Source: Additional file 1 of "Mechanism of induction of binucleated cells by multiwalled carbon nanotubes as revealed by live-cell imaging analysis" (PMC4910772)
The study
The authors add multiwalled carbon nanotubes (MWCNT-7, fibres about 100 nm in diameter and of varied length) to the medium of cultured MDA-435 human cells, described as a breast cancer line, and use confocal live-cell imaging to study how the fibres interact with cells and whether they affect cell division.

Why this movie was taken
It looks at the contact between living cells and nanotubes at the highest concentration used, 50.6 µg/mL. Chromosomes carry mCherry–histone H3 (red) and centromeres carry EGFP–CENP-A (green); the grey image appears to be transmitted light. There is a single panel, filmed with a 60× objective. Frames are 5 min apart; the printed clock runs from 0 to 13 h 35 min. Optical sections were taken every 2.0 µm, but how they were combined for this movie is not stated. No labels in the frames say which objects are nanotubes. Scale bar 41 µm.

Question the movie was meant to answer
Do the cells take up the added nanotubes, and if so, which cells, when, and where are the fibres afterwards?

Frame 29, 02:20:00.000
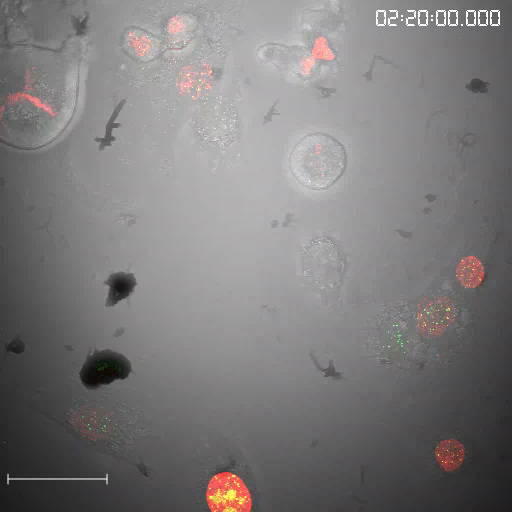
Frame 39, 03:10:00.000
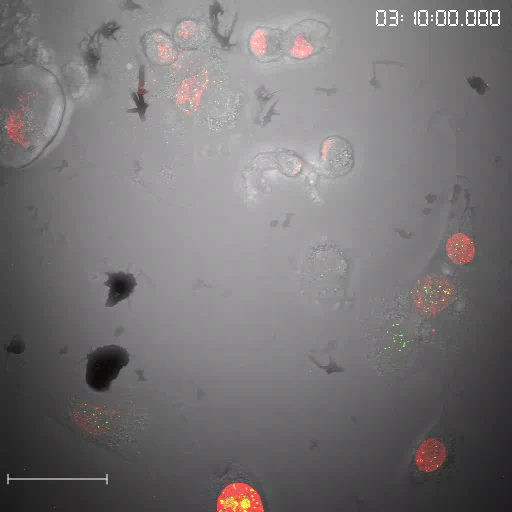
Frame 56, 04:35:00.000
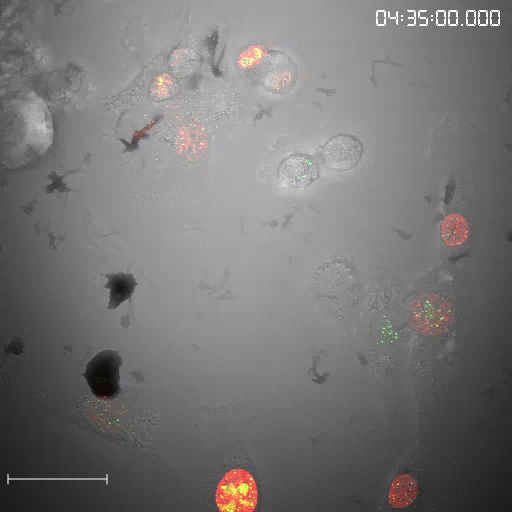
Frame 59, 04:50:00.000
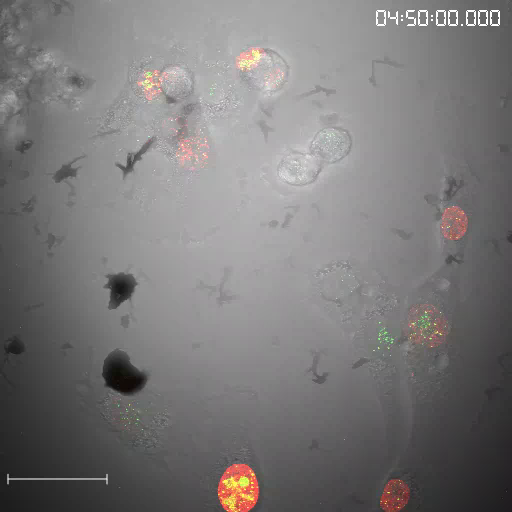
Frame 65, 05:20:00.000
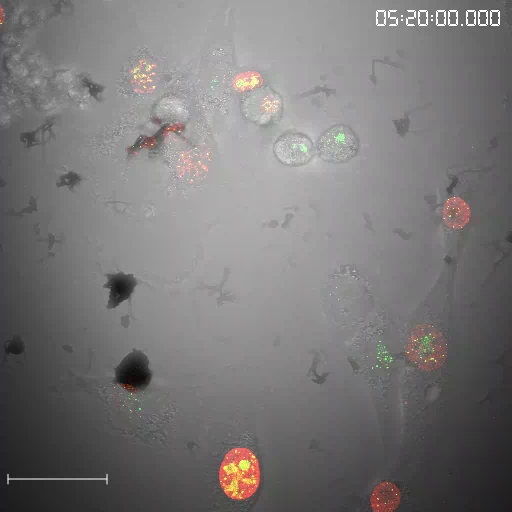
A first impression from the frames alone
EGFP–CENP-A becomes undetectable in mitosis while H3 stays bright, then returns strongly in daughters about 2–2.5 h after anaphase. The cell with the large CENP-A accumulation loses it on rounding (frames 19–24), and the very bright H3 cell loses all its CENP-A patches between frames 131 and 136. The large lower-right cell dims as it rounds. No discrete centromere dots are evident on any mitotic plate in the sheets, although H3 is clear. CENP-A then returns in daughters: anaphase by 1:50 is followed by signal around 3:50–4:15, and anaphase by 2:45 by signal around 4:35–5:20. Centromeric CENP-A is normally retained through mitosis, and new CENP-A is loaded in early G1, so the return fits loading but the mitotic loss is unexpected. Earlier notes blamed focus, but only one channel is lost, and the last divider's halves brighten while still round. Possible causes are dispersal or turnover of excess nucleolar-like CENP-A, different optical sectioning of the two channels, or EGFP too dim beside strong H3.

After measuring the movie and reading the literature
Green centromere tag unseen in dividing cells
In five of five dividing human cells the green tag meant to mark centromeres could not be seen on the red chromosomes, and it came back in the daughter nuclei hours later; whether the protein really leaves or the recording misses it is not known.

These cells carry a red tag on chromatin and a green tag on CENP-A, the histone that marks centromeres. Centromeric CENP-A is normally inherited through division, so green dots should sit on metaphase chromosomes. The decisive tests, raw sections, total green and antibody staining, cannot be run here, so what follows is about what is visible.

In five of five mitotic cells no discrete green appears on visible red chromosomes. Four were green beforehand and all four lost it. The cleanest is the bottom cell: within 25 min its green sum falls from 53,520 to 4,896 while red drops about a fifth and recovers, and green neighbours barely change. It is also the only clean case. In the top and lower-right cells H3 shrinks as the green goes, then returns condensed without green; in the middle cell H3 is not visible at the moment of loss. The claim that only one channel is lost thus holds in one of four. Adding a cell's own interphase dots to its plate shows that full-strength dots would be detected and quarter-strength dots mostly missed: a several-fold fall, not absence.

Green returns in four of four daughters of two timed divisions, first seen 1.5-2.3 h after anaphase and strong by about 2.5 h, later in one sister. A further pair, whose division was not filmed, turns green only at about 4 h 40 min, so the delay may not be fixed.

Focus is a serious rival. Rounder daughters tend to turn green later. But the lower-right cell is round and still green before losing it, a rounded, apparently non-mitotic cell is green for hours, and the middle daughters turn green while round. I put focus or section handling at 30%.

The best reading, 45%, is that most visible green is excess EGFP-CENP-A in nucleolus-like patches that disperses at mitotic entry and gathers again in G1, with the centromeric remainder under the display threshold. That mechanism is inferred; no cytoplasmic haze was found, and dots fade along with patches. Real removal of the tagged protein is possible but untested.

The source text is silent, but Fig. 2B shows the same sequence at half the dose, and Fig. 2A shows dividing cells without green. The nearest paper opened, PMC10172491, says centromeric CENP-A passes through mitosis intact while ectopic CENP-A turns over; G1 loading is known, and tagged CENP-A is known to behave abnormally. What remains is a caution about using this line to score centromeres in mitosis.

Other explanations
1. Focus/section effect, alone or with the above (30%, raised). For: loss coincides with rounding; H3 dips too in 2 cells and is unseen in a third; of the top daughters the flatter one turns green first and the rounder one lags; the upper-left pair is round and red-only, then green when flat; section handling is unstated. Against: the lower-right cell is already rounded while still green at frames 112-122, then loses green; one rounded, apparently non-mitotic cell is green at frames 88-132; the middle daughters turn green while round; H3 returns in plane on 5 of 5 mitotic figures without green.
2. Real removal or degradation of the tagged protein with resynthesis and G1 loading (13%). For: dots go too; return is in G1. Against: no test separates it from dilution below threshold.
3. Green dots are not centromeres in this line (9%): untested.
4. Red overlay or saturation hiding green (2%): red clipping is only 4-10% at the moment of loss; unsaturated cells behave alike.
5. Bleaching or global drift (1%): flat neighbours and return.
6. Nanotube effect as cause: no untreated movie, cannot be excluded.

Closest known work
Nearest opened: PMC10172491 (review): centromeric CENP-A is quantitatively transmitted through mitosis, ectopic CENP-A turns over like bulk chromatin. It supports a labile excess pool and conflicts with unseen centromere dots. 
PMC11145777 (passages): tagged CENP-A is not equivalent to native; N-terminal GFP-CENP-A has diminished centromere deposition; no mitotic loss in the passages read.
PMC10281518 (passages): mislocalised CENP-A found on metaphase spreads, a contrast.
PMC3938055 (passages): human CENP-A assembly mainly in G1, fits the return.
PMC3114758 (passage): stable transmission of CENP-A.
PMC5522188 (passages) and PMC6203356 (no match): nothing on mitotic loss.
Abstract only: PMC4412405 (C. elegans CPAR-1 GFP lost at anaphase I), PMC3093364, PMC3531500.
Left as new: only that this reporter line shows no visible green on mitotic chromosomes under these display settings. Search covers open papers only.

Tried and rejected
Bleaching and field-wide drift; red clipping hiding green; cell height as sole cause (2 rounded green cells and 1 round green daughter pair, though height remains a live contributor). Cytoplasmic haze sought, not found, uninformative under the black level. Dot spike-in was insensitive below half strength. My earlier statement that one channel only is lost in at least 3 cells was wrong: it holds cleanly in 1 of 4.

